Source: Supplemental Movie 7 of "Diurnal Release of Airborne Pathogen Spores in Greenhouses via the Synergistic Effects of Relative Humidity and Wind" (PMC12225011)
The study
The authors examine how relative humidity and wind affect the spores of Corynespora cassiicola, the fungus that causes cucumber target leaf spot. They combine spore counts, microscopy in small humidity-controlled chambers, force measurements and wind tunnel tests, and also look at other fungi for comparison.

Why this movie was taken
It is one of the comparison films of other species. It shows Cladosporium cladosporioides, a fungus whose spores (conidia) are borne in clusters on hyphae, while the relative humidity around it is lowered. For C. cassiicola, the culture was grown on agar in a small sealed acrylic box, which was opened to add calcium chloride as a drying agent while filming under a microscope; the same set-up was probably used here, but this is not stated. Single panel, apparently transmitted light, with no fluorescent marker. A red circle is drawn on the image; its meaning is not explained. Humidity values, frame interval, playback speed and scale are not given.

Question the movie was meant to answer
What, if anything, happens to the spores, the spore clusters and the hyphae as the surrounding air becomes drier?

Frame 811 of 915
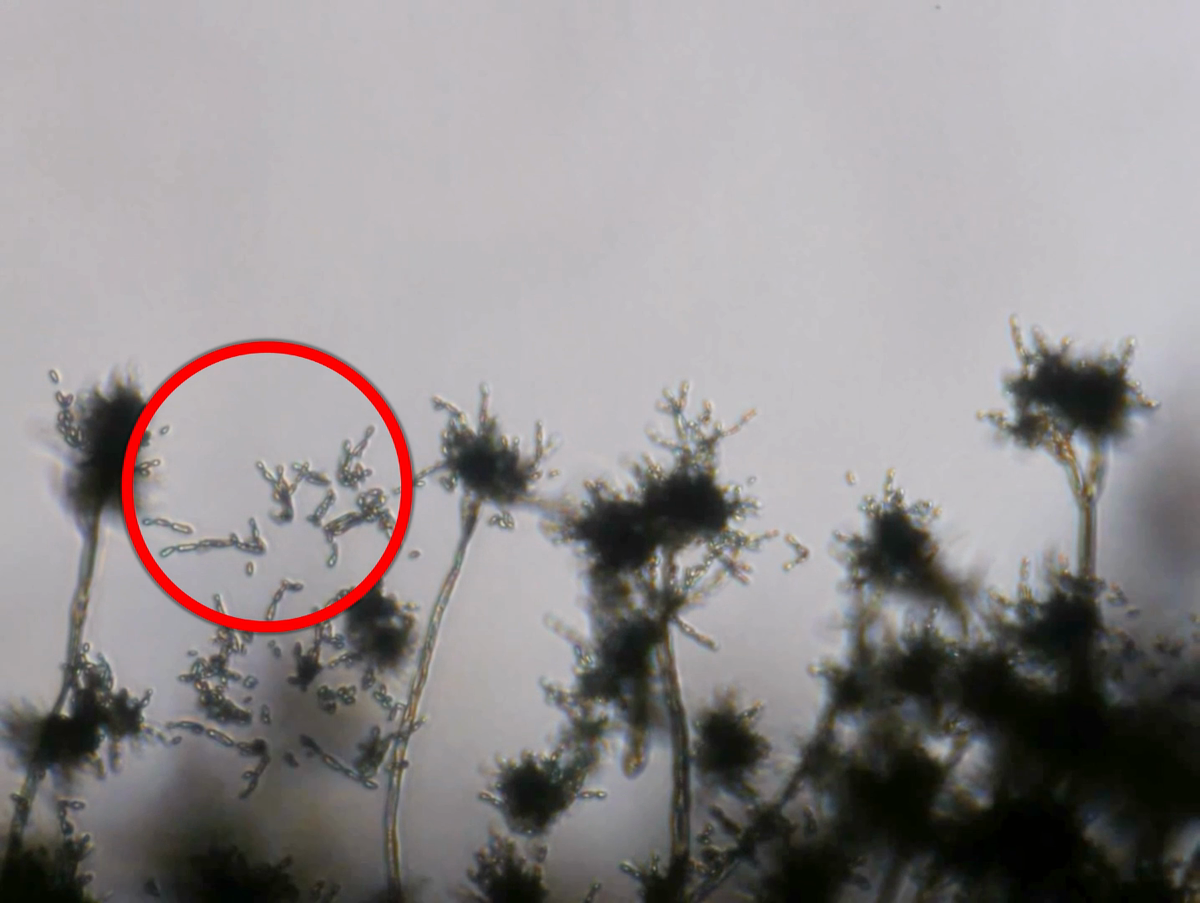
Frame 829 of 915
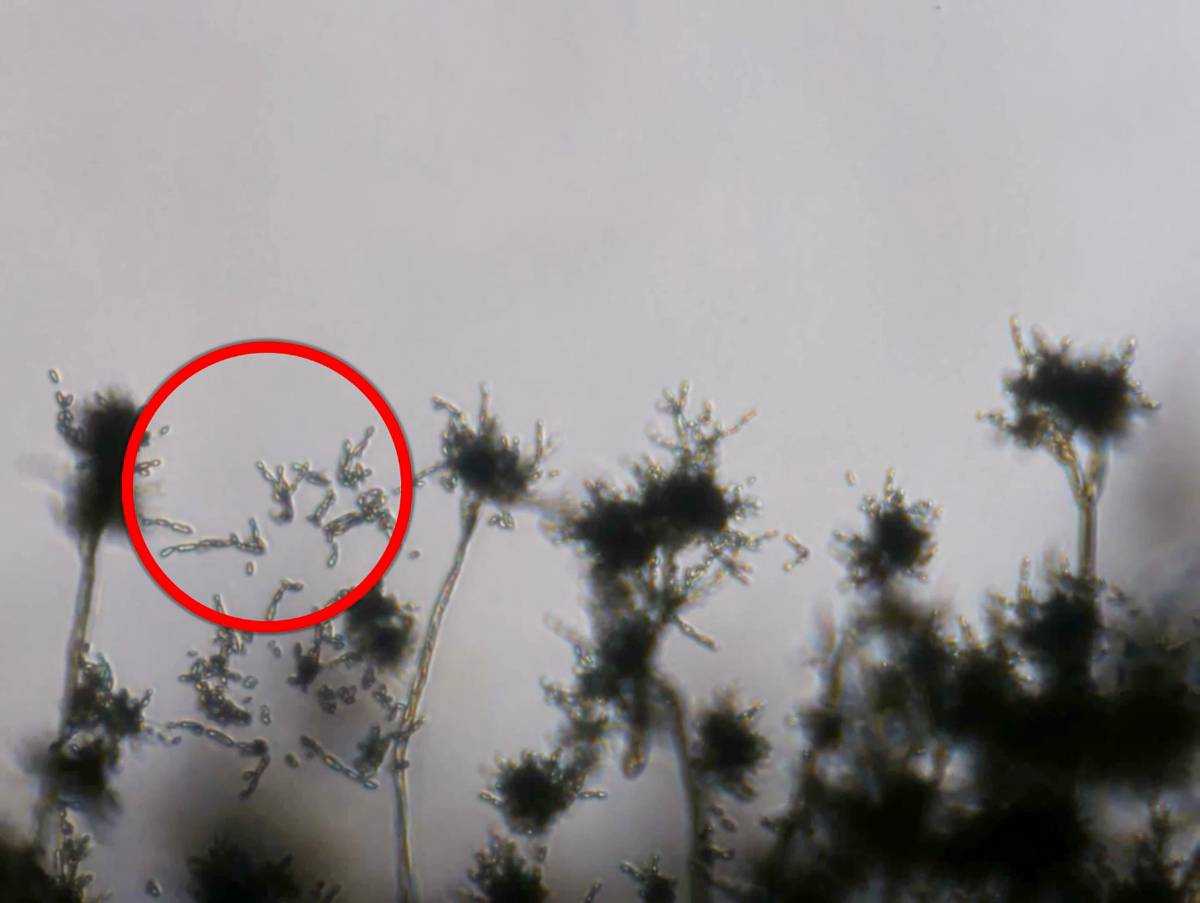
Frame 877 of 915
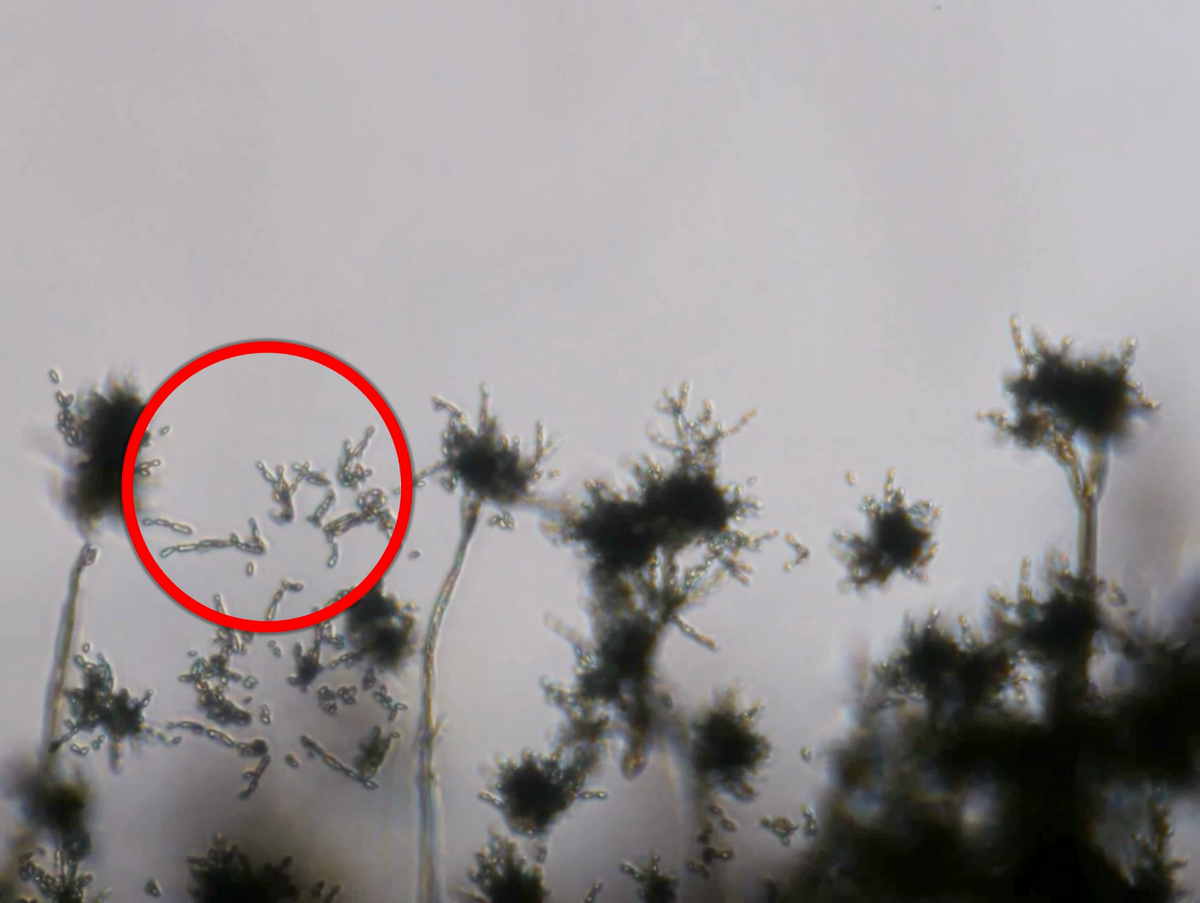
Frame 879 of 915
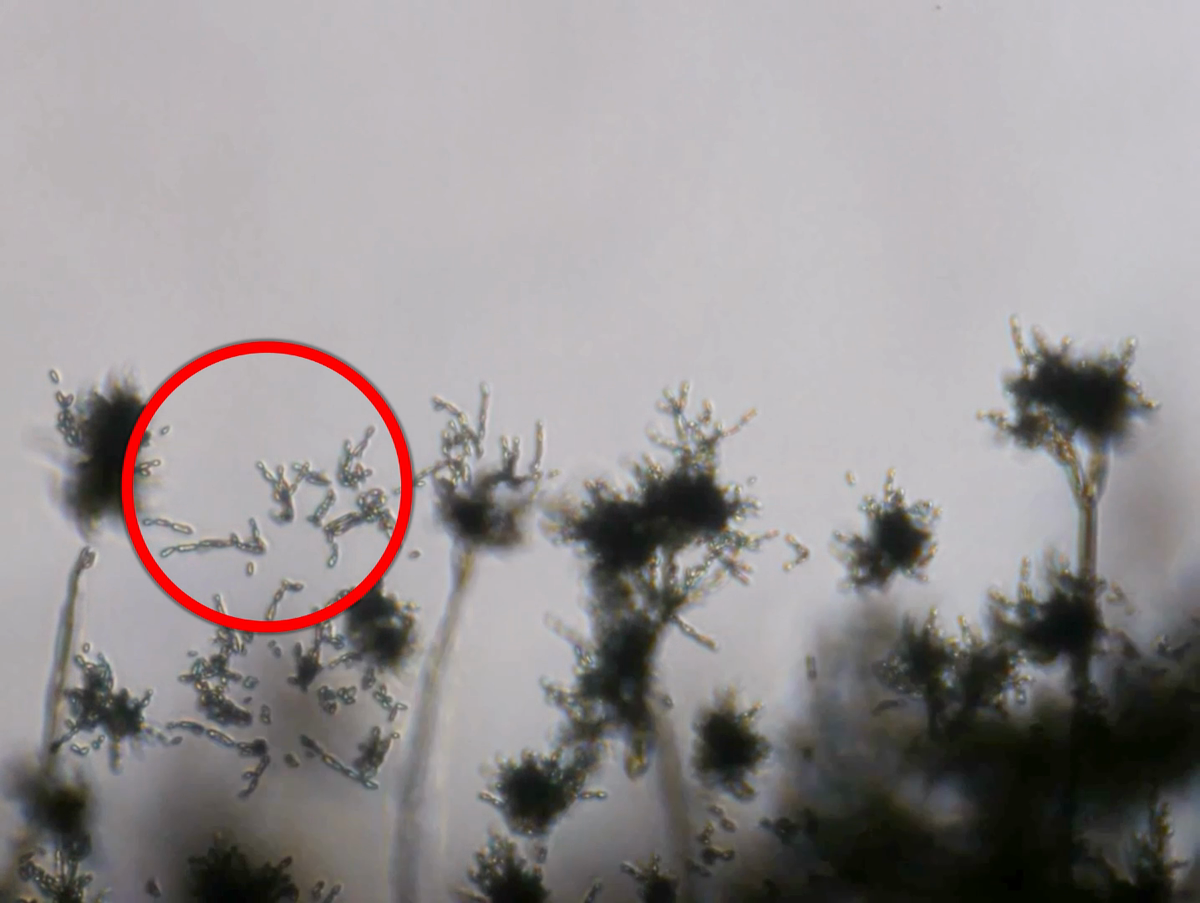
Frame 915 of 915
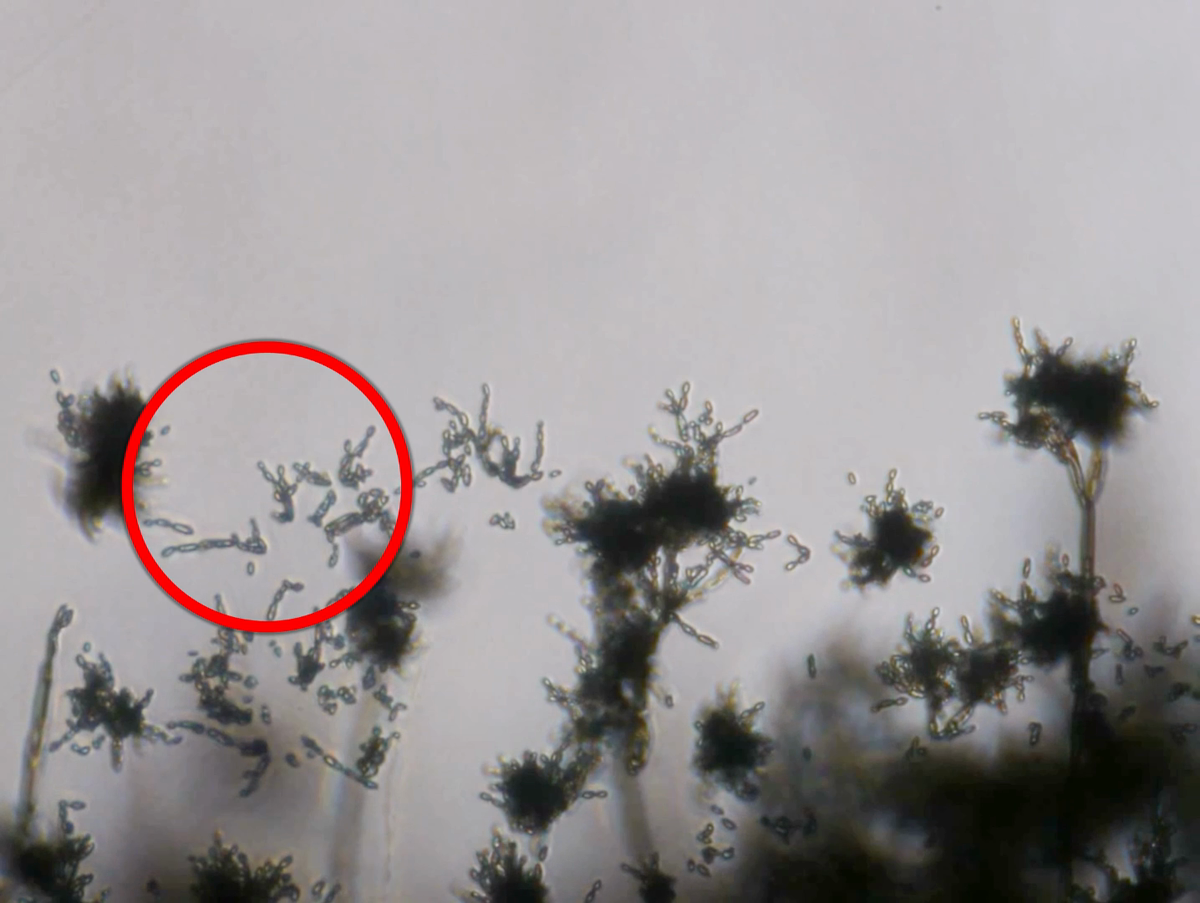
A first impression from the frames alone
A conidiophore withdraws and leaves its outer spore chains behind as an intact canopy. Seen: between 877 and 879 the dark core drops and blurs while the upper chains stay sharp. A remaining bridge is gone by about 881, and the core then slides away while the chains keep their arrangement. Inference: the break runs through the head, at junctions between core and outer chains, while links within the chains survive. Losing focus suggests the stalk leaves the focal plane, so the pull may be partly perpendicular to an unseen wall. Chains could therefore be harvested as multicellular units by peel-off contact, with no wind and no active discharge. The wall may also be what keeps the chains together.

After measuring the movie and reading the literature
Drying mould pulls away, leaving stuck spore chains
As a Cladosporium colony dries, one spore-bearing stalk suddenly pulls back and leaves many of its outer spores behind in their original arrangement, most likely because they were already stuck to a clear wall of the small chamber.

No test here shows the wall itself: there is no z-stack, side view or wall-free control, and humidity and force were not recorded in this film. The event is seen; its cause is inferred.

Cladosporium carries its spores in branching chains on a stalk. In this drying colony, one stalk (1 of 1 event studied) parts from its outer chains almost at once. Up to frame 877 the head is still. By 879 its dark core has dropped about 37 pixels; it then blurs and slides to the lower left. The outer chains stay within about one pixel afterwards, forming one connected outline of perhaps dozens of spores. A dark bridge persists at 879 and gives way by about 883, so at least part was probably still joined. The joints are hidden, so the break site is inferred; before the break, matches are only moderate because the core overlaps the chains. Some other chains left with the core.

The chains neither fall nor recoil, and unsupported pieces across the field also stay put. The stalk region shifts at 875 while the head does not. The simplest account is that the chains were stuck to a transparent wall and the retreating stalk tore away. In Movie 1, of Corynespora, one released spore stays while the stalk end recedes, and condensation droplets lie sharp in its plane. That fits a wall, but a still-attached spore drifts alike, so it is support and not proof. The same canopy-leaving snap was seen in none of five other movies. Two other heads in this movie part more slowly. On the left the whole head stays and the bare stalk withdraws, so the weakest point varies.

The paper reports hyphal deformation and release "singly or in multiples", not this event or wall adhesion. Figure 2J shows earlier stills of another cluster; the supplementary images could not be displayed. Published Aspergillus adhesion forces, 3.6 to 14.8 nN on coated surfaces, are similar to or above the chain detachment forces the paper gives: plausible, but other species and surfaces.

That dry chains come off on contact is ordinary. What remains is one clear event and a caution: in a small box a wall may contribute to the "release" being watched. Movie 8 shows spores newly appearing in view, so this does not overturn the paper's counts. A z-stack, or a chamber with no surface in reach, would decide it.

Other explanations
Percentages are judgements. (a) Free release in air, then suspended or fallen chains: against, no shift >1 px at release or over the following 36 frames; about 3%. (b) The chains belonged to another conidiophore or were loose before 877 (the reader's refuter): not fully excluded, as junctions are hidden by the core and pre-break NCC is 0.46-0.75. Against: a dark bridge joins the displaced core to the canopy at 879 and gives way by 881-883. As a complete account about 10%; some individual chains could have been loose, which is compatible with the wall reading. (c) Chains held by hyphae or neighbouring clusters rather than a wall: the canopy's left arm reaches the circle; against, unsupported single pieces also stay fixed; about 8%. (d) Splice, focus step or compression: small global refocus near 883 and block noise at lower right in 871, neither can move a core 37 px while leaving chains; under 2%. (e) Jerking or active discharge throwing the chains: the chains do not move; about 2%.

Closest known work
Nearest opened: PMC12225011 (source): same film, release singly or in multiples with hyphal deformation, attributed to drying and jerking. Left as new: one described event in which the core withdraws and the chains stay fixed, and the unreported likelihood of a wall holding them. PMC10674310 (opened, passages): single A. niger conidium adhesion on coated surfaces, 3.6-14.8 nN; no chains, no drying colony. PMC9785730 (opened, passages): conidia taken from standing powdery mildew chains by an electrostatic insulator; an outside surface collects spores, but by charge and only the top conidia. Opening lines only: PMC10145998 (contact transfer of Metarhizium conidia by weevils), PMC4988216, PMC8718519. From memory, untested: tape-lift mounts, where contact removes Cladosporium chains; Meredith's work on drying-driven conidial discharge. Eight searches found no paper showing a drying conidiophore tearing itself from wall-held chains; a title/abstract search of open papers does not prove absence.

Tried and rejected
First segmentation merged everything through the red ring (discarded); a second threshold worked for the canopy but is clipped at the ring. Counting single against multi-spore pieces was dropped because touching pieces merge. Lower-stalk tracking has low NCC. The left stalk's withdrawal (about 80 px) starts at the search limit, so it is a lower bound. The circled cluster's dark core falls from 11,575 px (frame 1) to 749 (801) and 696 (877) but rises to 1,089 at 915 as the second head enters; the early fall also includes brightening of the field. Group below the head first taken as shed debris: rejected, static since frame 45. Curvularia viewed, not tracked. Folder other1 was not opened by me and not used. My earlier draft said nine searches; it was eight. It also gave Movie 1's shared drift as strong support; narrowed, because an attached spore drifts alike.

